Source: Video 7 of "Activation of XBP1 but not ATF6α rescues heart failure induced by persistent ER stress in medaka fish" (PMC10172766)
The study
The authors knock out AXER, a gene encoding an ATP/ADP exchanger in the ER membrane, in medaka fish. The aim is to burden the fish with ER stress from fertilization onward, follow development, and test how branches of the unfolded protein response affect the outcome.

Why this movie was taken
It belongs to a series of ten recordings of blood flow in the caudal vein above the yolk: AXER +/+ at 5, 6, 7, 8 and 9 days post-fertilization (dpf; Videos 1 to 5), then AXER −/− at the same ages (Videos 6 to 10). By that order this file is AXER −/− at 6 dpf; medaka normally hatch at 7 dpf. It is a single-panel colour view through a stereomicroscope, with no fluorescent marker; red blood cells are tracked in the study as the sign of flow. No label marks which vessel in view is the caudal vein. Scale bar 75 µm. There are 30 frames; no clock is printed. The methods give 10 s for caudal vein recordings, but whether this file spans exactly that is not stated.

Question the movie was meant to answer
Is blood moving in the caudal vein of an AXER −/− fish at this age, and how does the flow look?

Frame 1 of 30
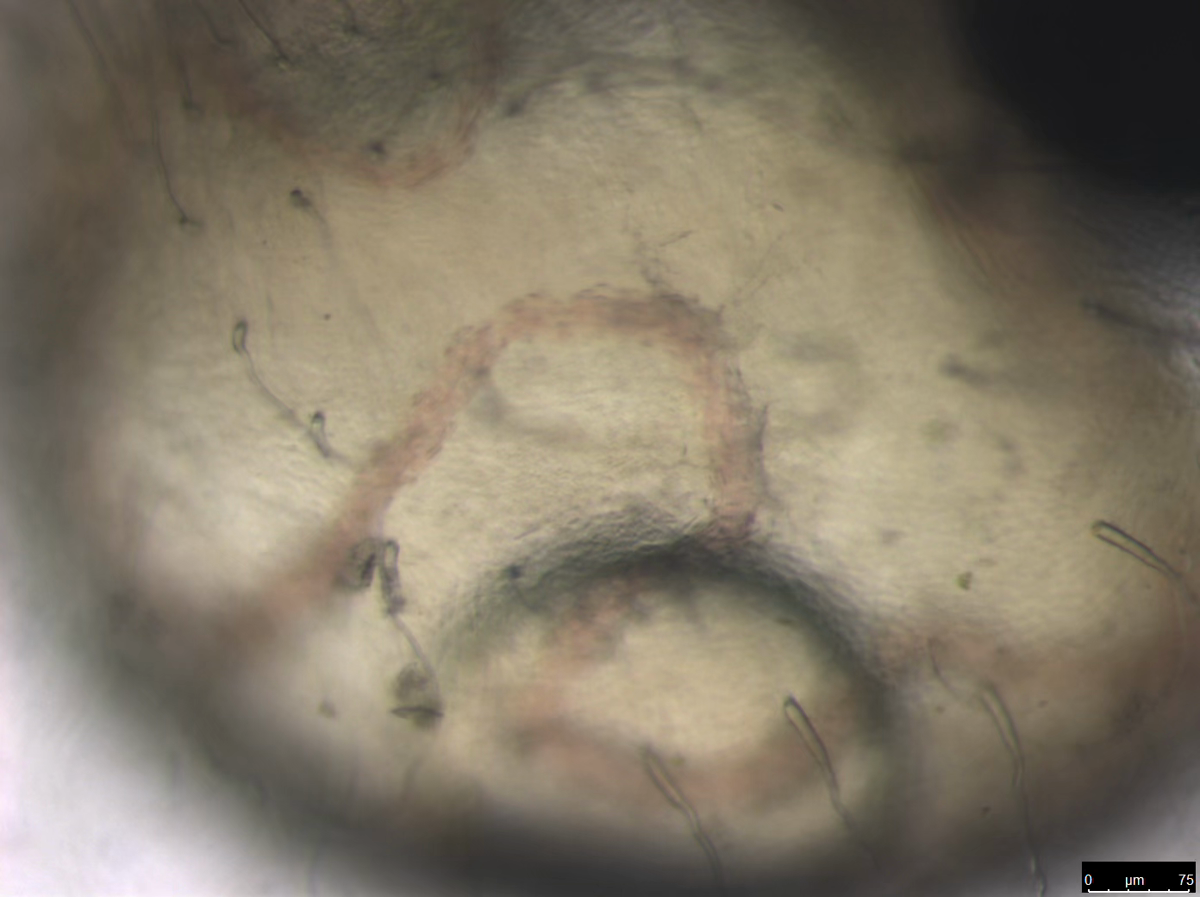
The embryo's yolk circulation is filled with blood: a vessel carrying pigmented red cells arches over the pale yolk and runs down to a dark-rimmed sphere, probably an oil droplet in the yolk. Haemoglobin supplies the contrast, since nothing is labelled. Other blood-tinted paths lie out of focus around and beneath it. Dark branched cells along the arch are probably pigment cells, which in medaka often settle on yolk vessels. The hair-like filaments belong to the chorion, so the fish appears to be still inside its egg coat, as expected one day before normal hatching.

In teleost embryos, the heart drives blood through the body, and veins return it across the yolk to the heart. AXER exchanges ATP for ADP across the ER membrane, supplying the chaperone BiP, which needs ATP to fold proteins. Without AXER, misfolded protein should build up and activate the unfolded protein response; secretory cells, and possibly heart and vessel cells, could suffer. The movie asks whether this mutant still moves blood.

So far, the mutant has made red cells and a continuous, open-looking vessel. The slightly streaked column of cells could reflect flow or simply crowded cells; one frame cannot separate moving blood from stalled blood, and which vessel is the caudal vein remains unmarked.

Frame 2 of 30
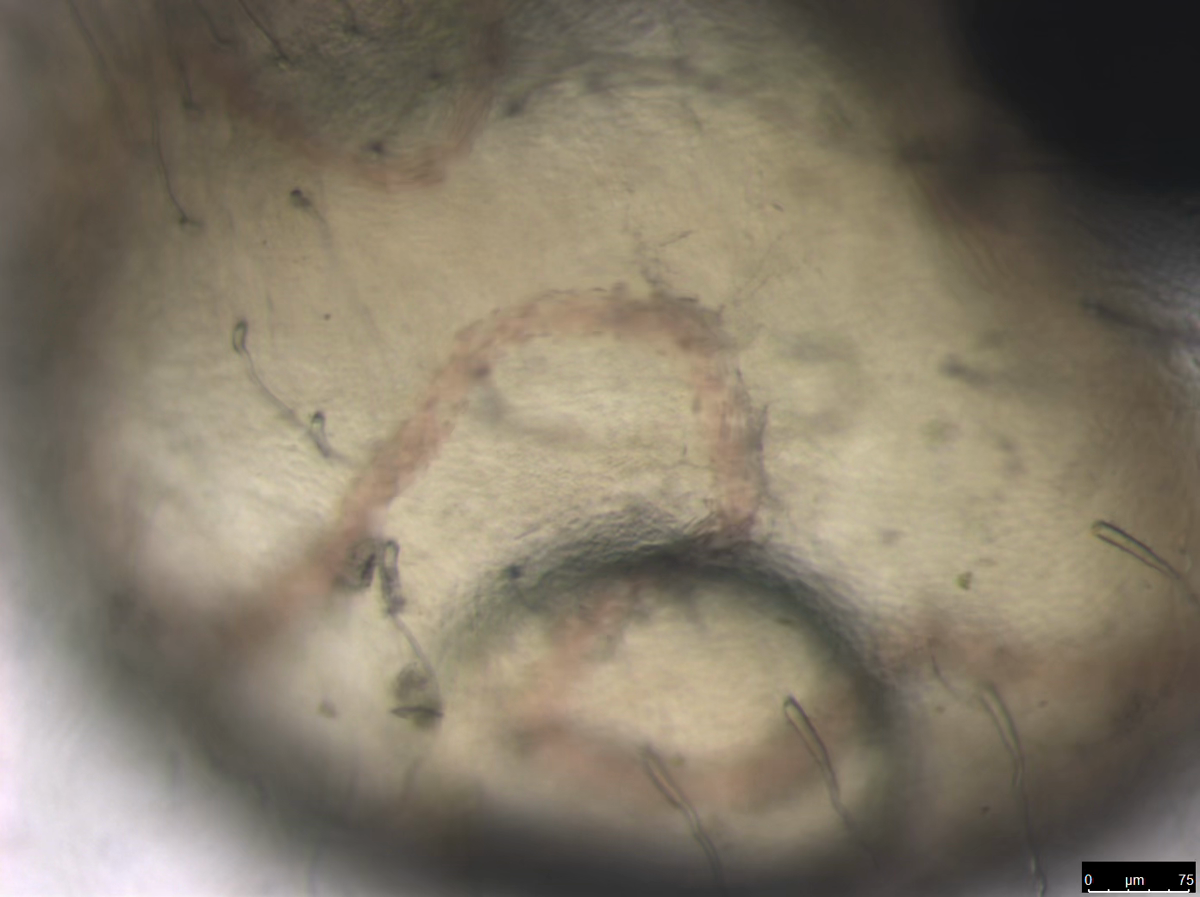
Blood is moving in this mutant, probably toward the heart. The red cells in the arching yolk vessel have rearranged since the first frame, while the pigment cells beside the vessel and the chorion's filaments have kept their places, so the embryo has not simply shifted. The best match between the two cell patterns is a shift of about 33 µm along the vessel, from the outer limb over the crest and down toward the oil droplet. Beyond the droplet, blood-tinted paths lead on toward the possible eye, near which a medaka embryo's heart lies. One pair of frames is weak evidence, and cells so crowded and alike cannot be followed one by one, but this favours flow over the stalled column left open earlier. It also suggests that the heart still generates a pressure difference despite the loss of AXER.

The vessel stays filled and about equally wide, with no break in the column. Beside the possible eye, at the yolk's far edge, a blurred patch has darkened with haemoglobin. The chorion filament next to it is unmoved, so this is probably blood filling a heart chamber or the vein entering it. Whether flow is steady or pulsed cannot be told from one interval.

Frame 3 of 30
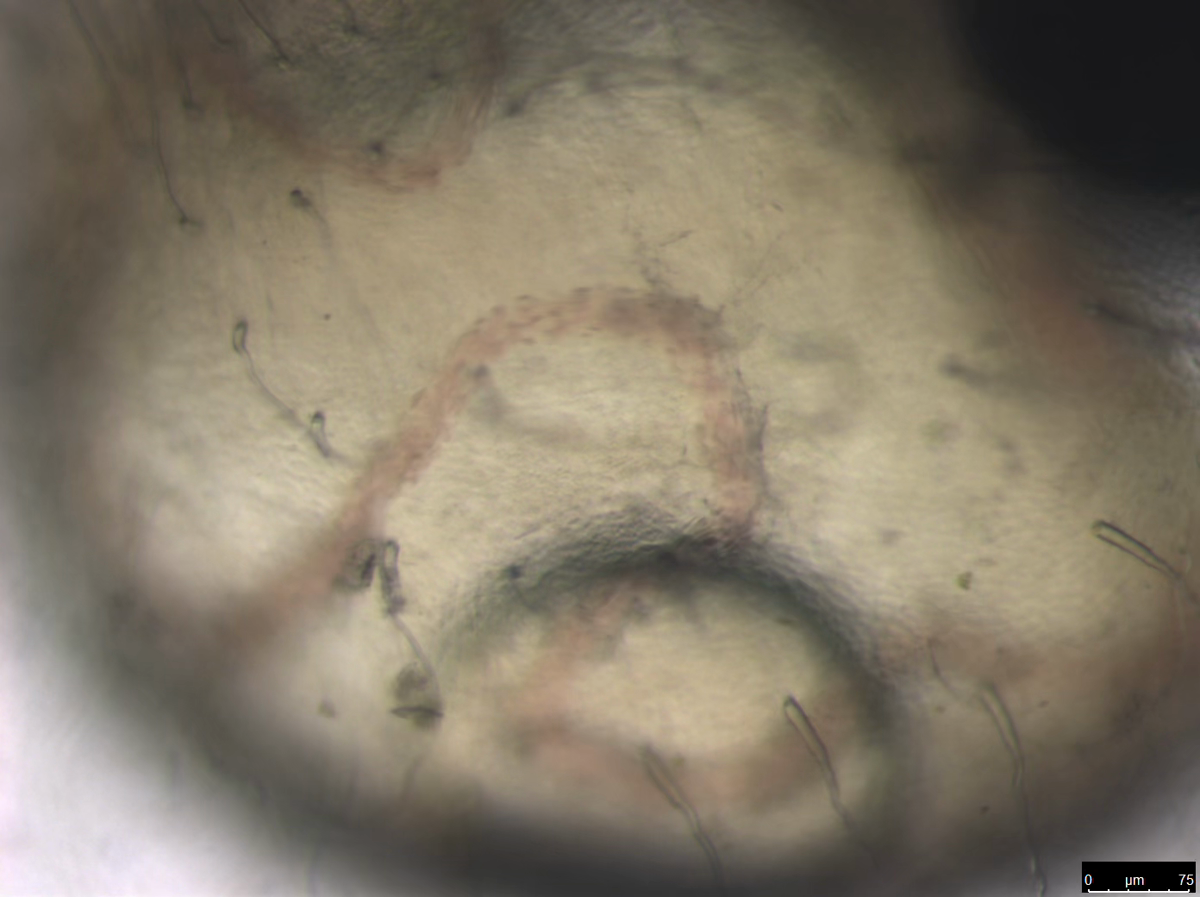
Blood has probably passed on to a second part of the heart, or of the venous inlet leading to it. The patch beside the possible eye that darkened with haemoglobin one frame ago has paled, and the part nearer the eye has become larger and redder, while the nearby chorion filaments and yolk surface stayed in place. A handover of haemoglobin between neighbouring compartments without whole-embryo movement fits chambers or wide vessels taking in red cells in turn. In medaka the heart lies near the head over the yolk, so the location is plausible, but nothing marks it. One handover cannot show a rhythm, and because a beat could pass between frames it cannot prove which part fills first.

In the arching yolk vessel, the red-cell pattern has again moved on by about 32 µm toward the oil droplet. A second step of the same size and direction makes forward flow much more likely than a to-and-fro shift. The vessel keeps its width, so no pulse-related widening is evident here.

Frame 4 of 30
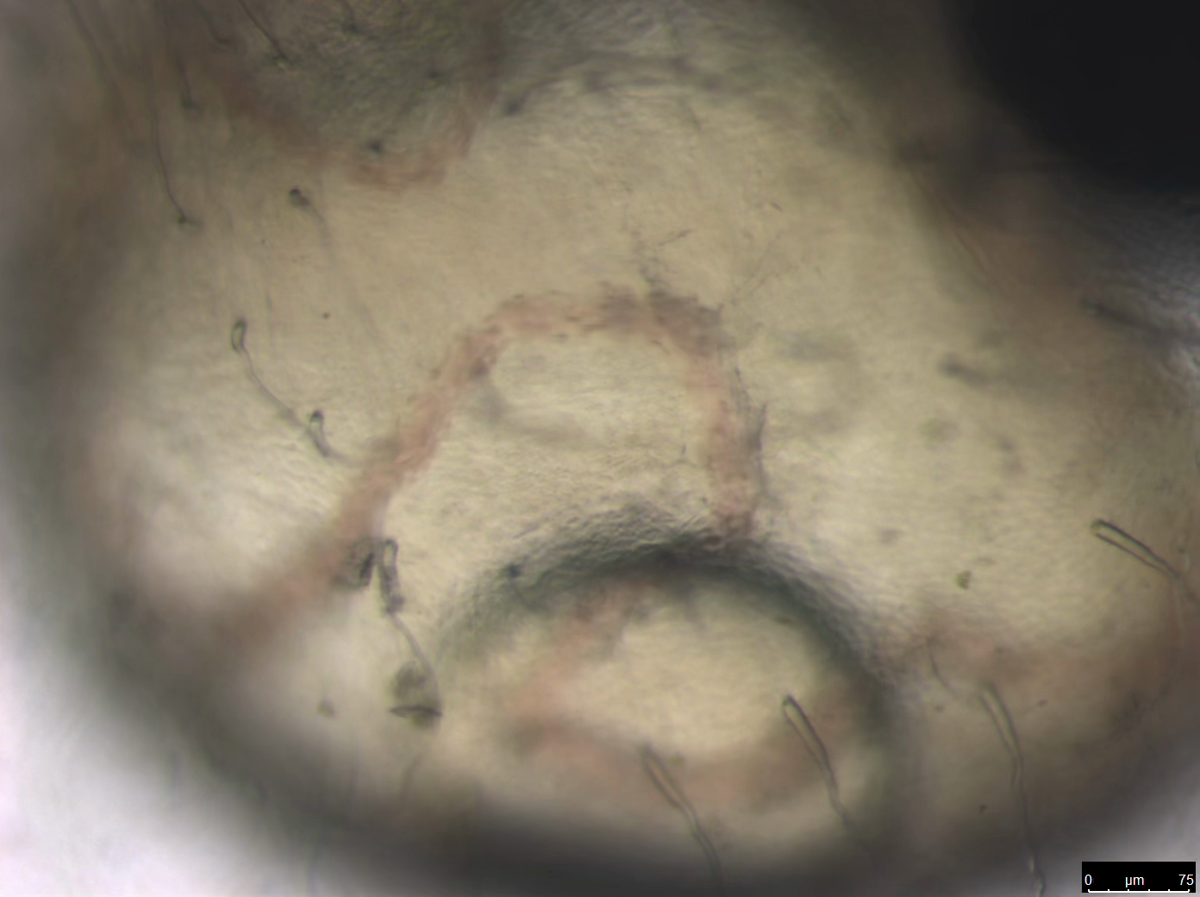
The blurred chamber beside the dark, possibly ocular structure has probably emptied. The redness it gained in the last interval has faded to a duller brown, while the neighbouring chorion filaments and the yolk surface have stayed in place. Filling followed by loss of haemoglobin is what a beating atrium or ventricle would do as it takes in red cells and ejects them, so this strengthens the heart reading. A large vein near the heart that swells and drains with each beat would look much the same, and a single fill and emptying gives neither a rate nor proof of a regular rhythm.

The red cells in the arching yolk vessel have taken a further step of about 35 µm toward the oil droplet, and the column remains continuous. Blood there keeps its pace while the chamber empties, so this mutant seems to retain a working pump, though how strong each beat is cannot be read.

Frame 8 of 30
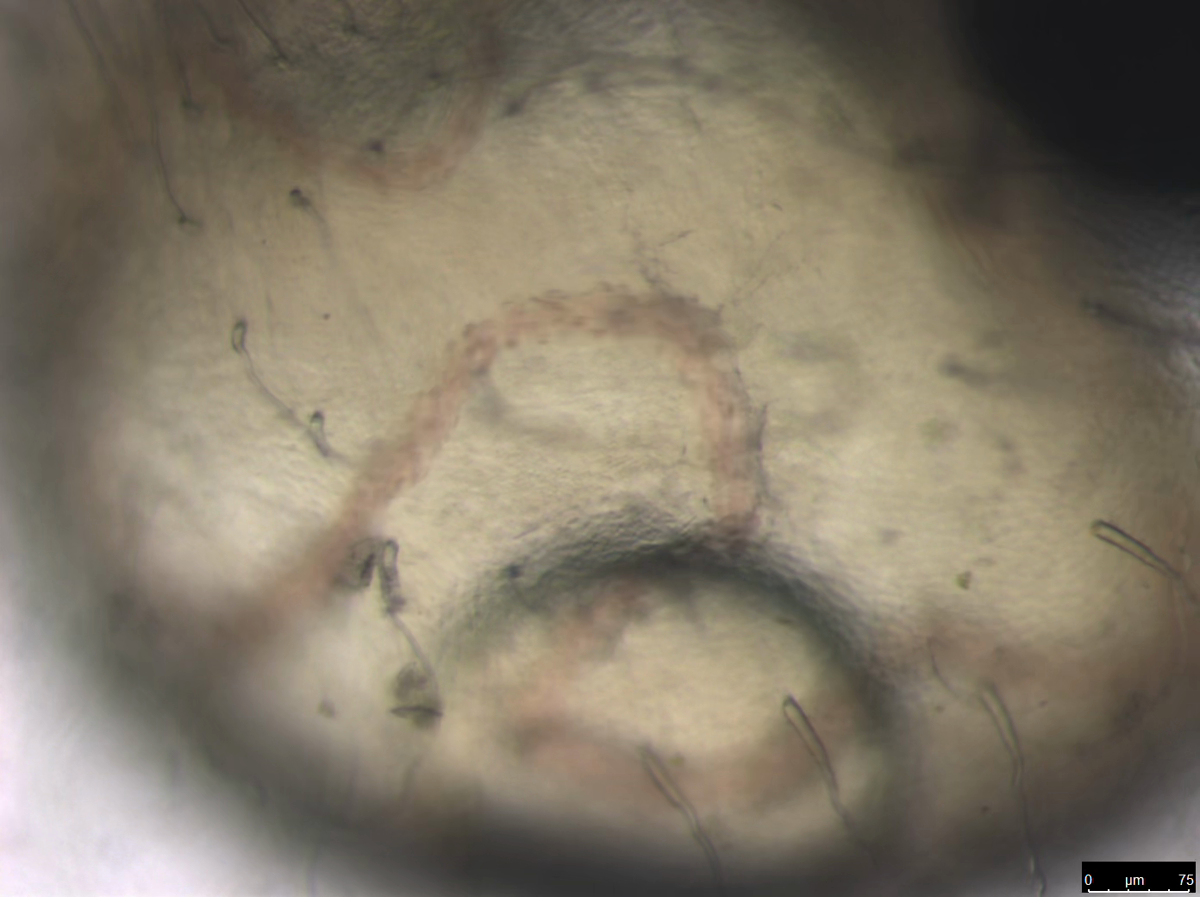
The heart, or a large vein it fills, has repeated its handover of blood. Beside the possible eye, haemoglobin darkens the farther part at frame 5, the part nearer the eye at frame 6, neither strongly at frame 7, and the outermost edge of the farther part again at frame 8. This repeats the order of frames 2 to 4, so a beating pump is more likely than a single surge. Two neighbouring compartments taking turns would fit an atrium and ventricle, though both are too blurred to identify. The three frames between repeats give no heart rate, because whole beats could fall between frames.

The circulation has otherwise kept its state. In the arching yolk vessel the red cells keep stepping toward the oil droplet by about 26 to 35 µm per frame, and the vessel remains full and similar in width. Cells are neither piling up nor leaving empty stretches, so inflow and outflow are probably about matched. The steps vary little from frame to frame, so flow in this AXER mutant looks continuous and one-way rather than stop-and-start.

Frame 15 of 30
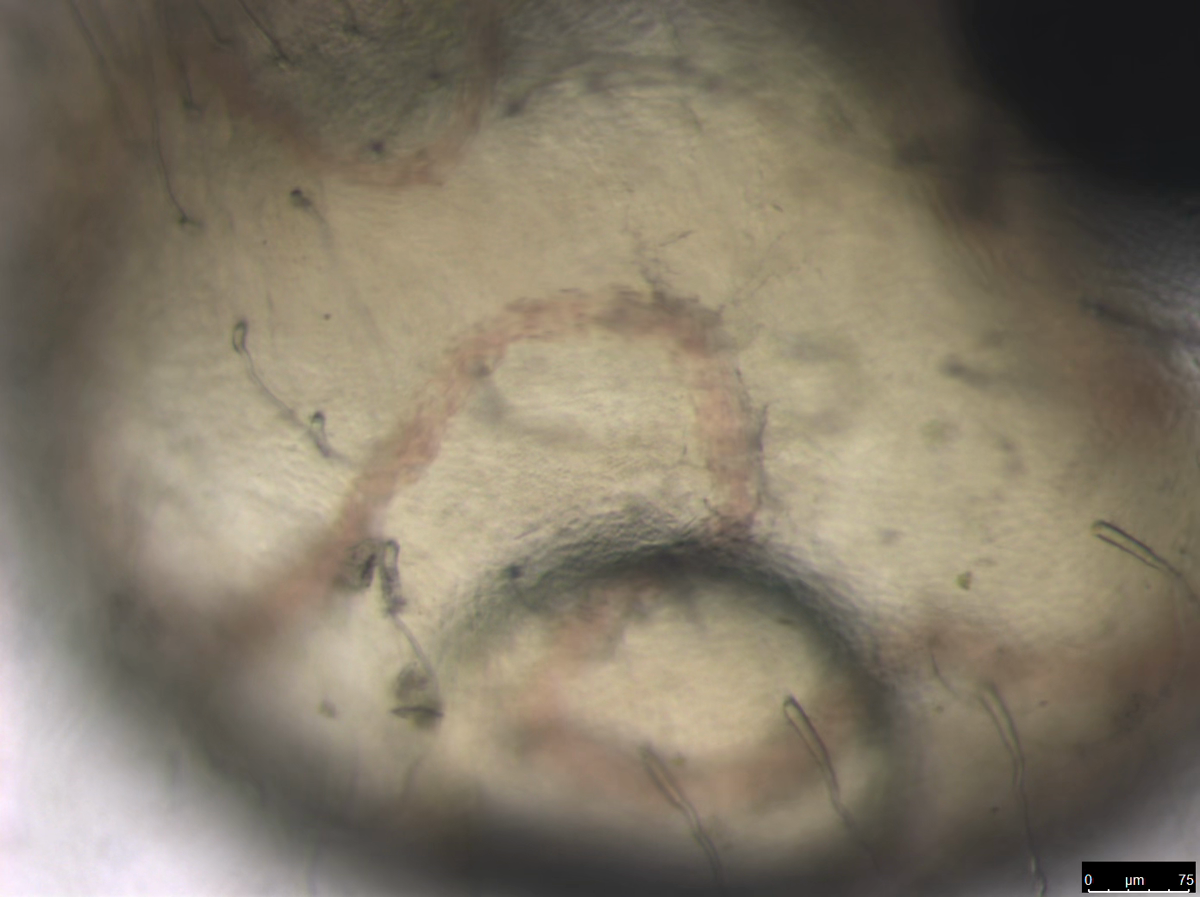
The mutant's heart, or a vessel it fills, is still cycling, and its rhythm is drifting slowly against the frames. Beside the possible eye, haemoglobin reddens the part nearer the eye at frame 9 and lingers there at frame 10. At frame 12 it spans both parts, at frame 13 it is nearer the eye, at frame 14 it fades, and at frame 15 it returns strongly to the farther part. The nearer part therefore filled at frames 3, 6, 9 and about 12 to 13, so the cycle seems to be slightly longer than three frames. A steady beat sampled at almost its own rhythm would give this creeping change without any altered beat. The continued alternation strengthens the reading of two compartments exchanging blood, but because whole beats may be missed, the true rate and which compartment fills first stay uncertain.

Downstream and upstream, circulation persists. Red cells in the arching yolk vessel still step about 27 to 35 µm per frame toward the oil droplet, and cells have also redistributed in the second loop nearer the embryo's body. Blood shows no sign of pooling or draining in this AXER mutant.

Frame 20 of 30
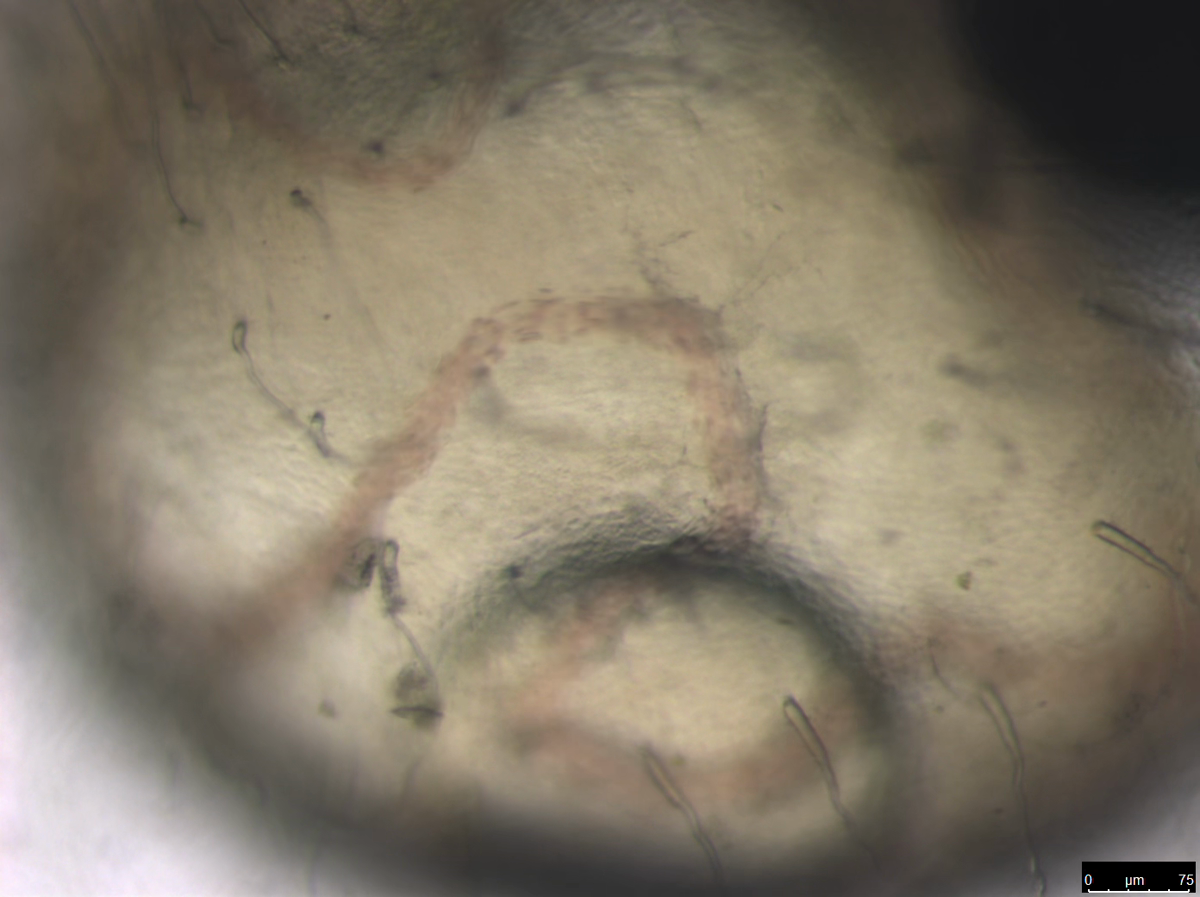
The mutant's heart, if that is what the blurred region beside the possible eye is, keeps a regular rhythm. Haemoglobin fills the part nearer the eye at frame 16, is faint at frame 17, reddens the farther part at frame 18, shifts nearer the eye at frame 19 and fades at frame 20. The two parts again take turns, now with little overlap, which strengthens the reading of two chambers that fill alternately.

If the file spans 10 s, the cycle of just over three frames could be a beat of about 57 per minute. A beat of about 123 per minute would look the same with the filling order reversed. Published medaka embryos beat at about 93 per minute at 6 dpf (PMC11346936) and about 175 near hatching at 28 °C (PMC7005164), so the faster reading is more likely for a healthy heart, but this repeat cannot reveal or exclude a slowed one.

Red cells in the arching yolk vessel still step toward the oil droplet by about 32 to 37 µm per frame, and that vessel and the loop beside the body stay filled at similar widths. Circulation therefore persists without visible pooling or draining.

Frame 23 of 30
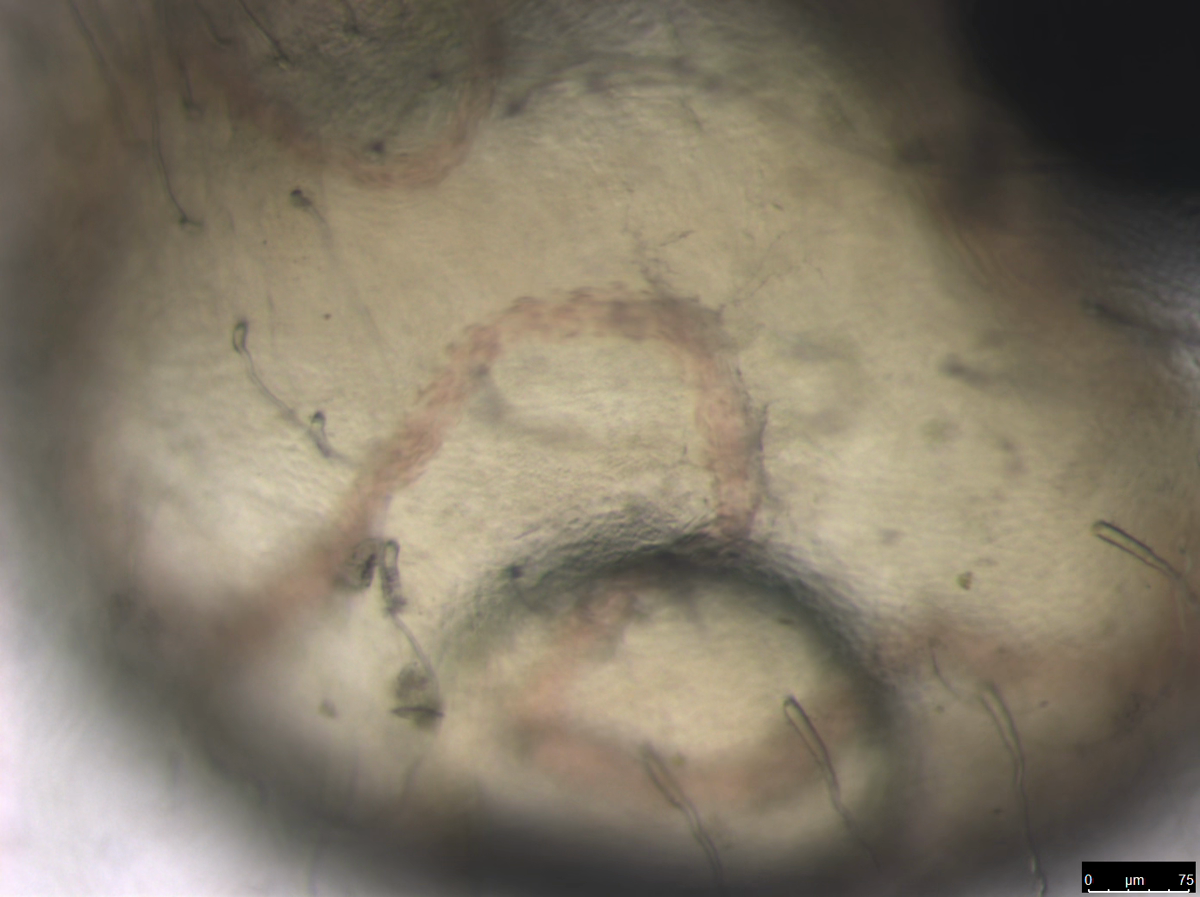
The mutant's circulation is holding a steady state rather than failing. The presumed heart beside the possible eye repeats its sequence: haemoglobin darkens the part farther from the eye at frame 21, reddens the part nearer it at frame 22, and fades from both at frame 23. The phase still matches frames 18 to 20, so no beat has visibly been skipped across these frames. Pacemaking and conduction between two chambers, if that is what these are, would both seem to survive loss of AXER so far. Whole unseen beats could fit between frames, so this constancy speaks for regularity, not for a normal rate.

Red cells continue along the arching yolk vessel toward the oil droplet, by about 25 to 35 µm per frame, and this vessel and the loop beside the body keep their calibre and filling. Venous return is therefore probably keeping pace with output, with no sign of congestion.

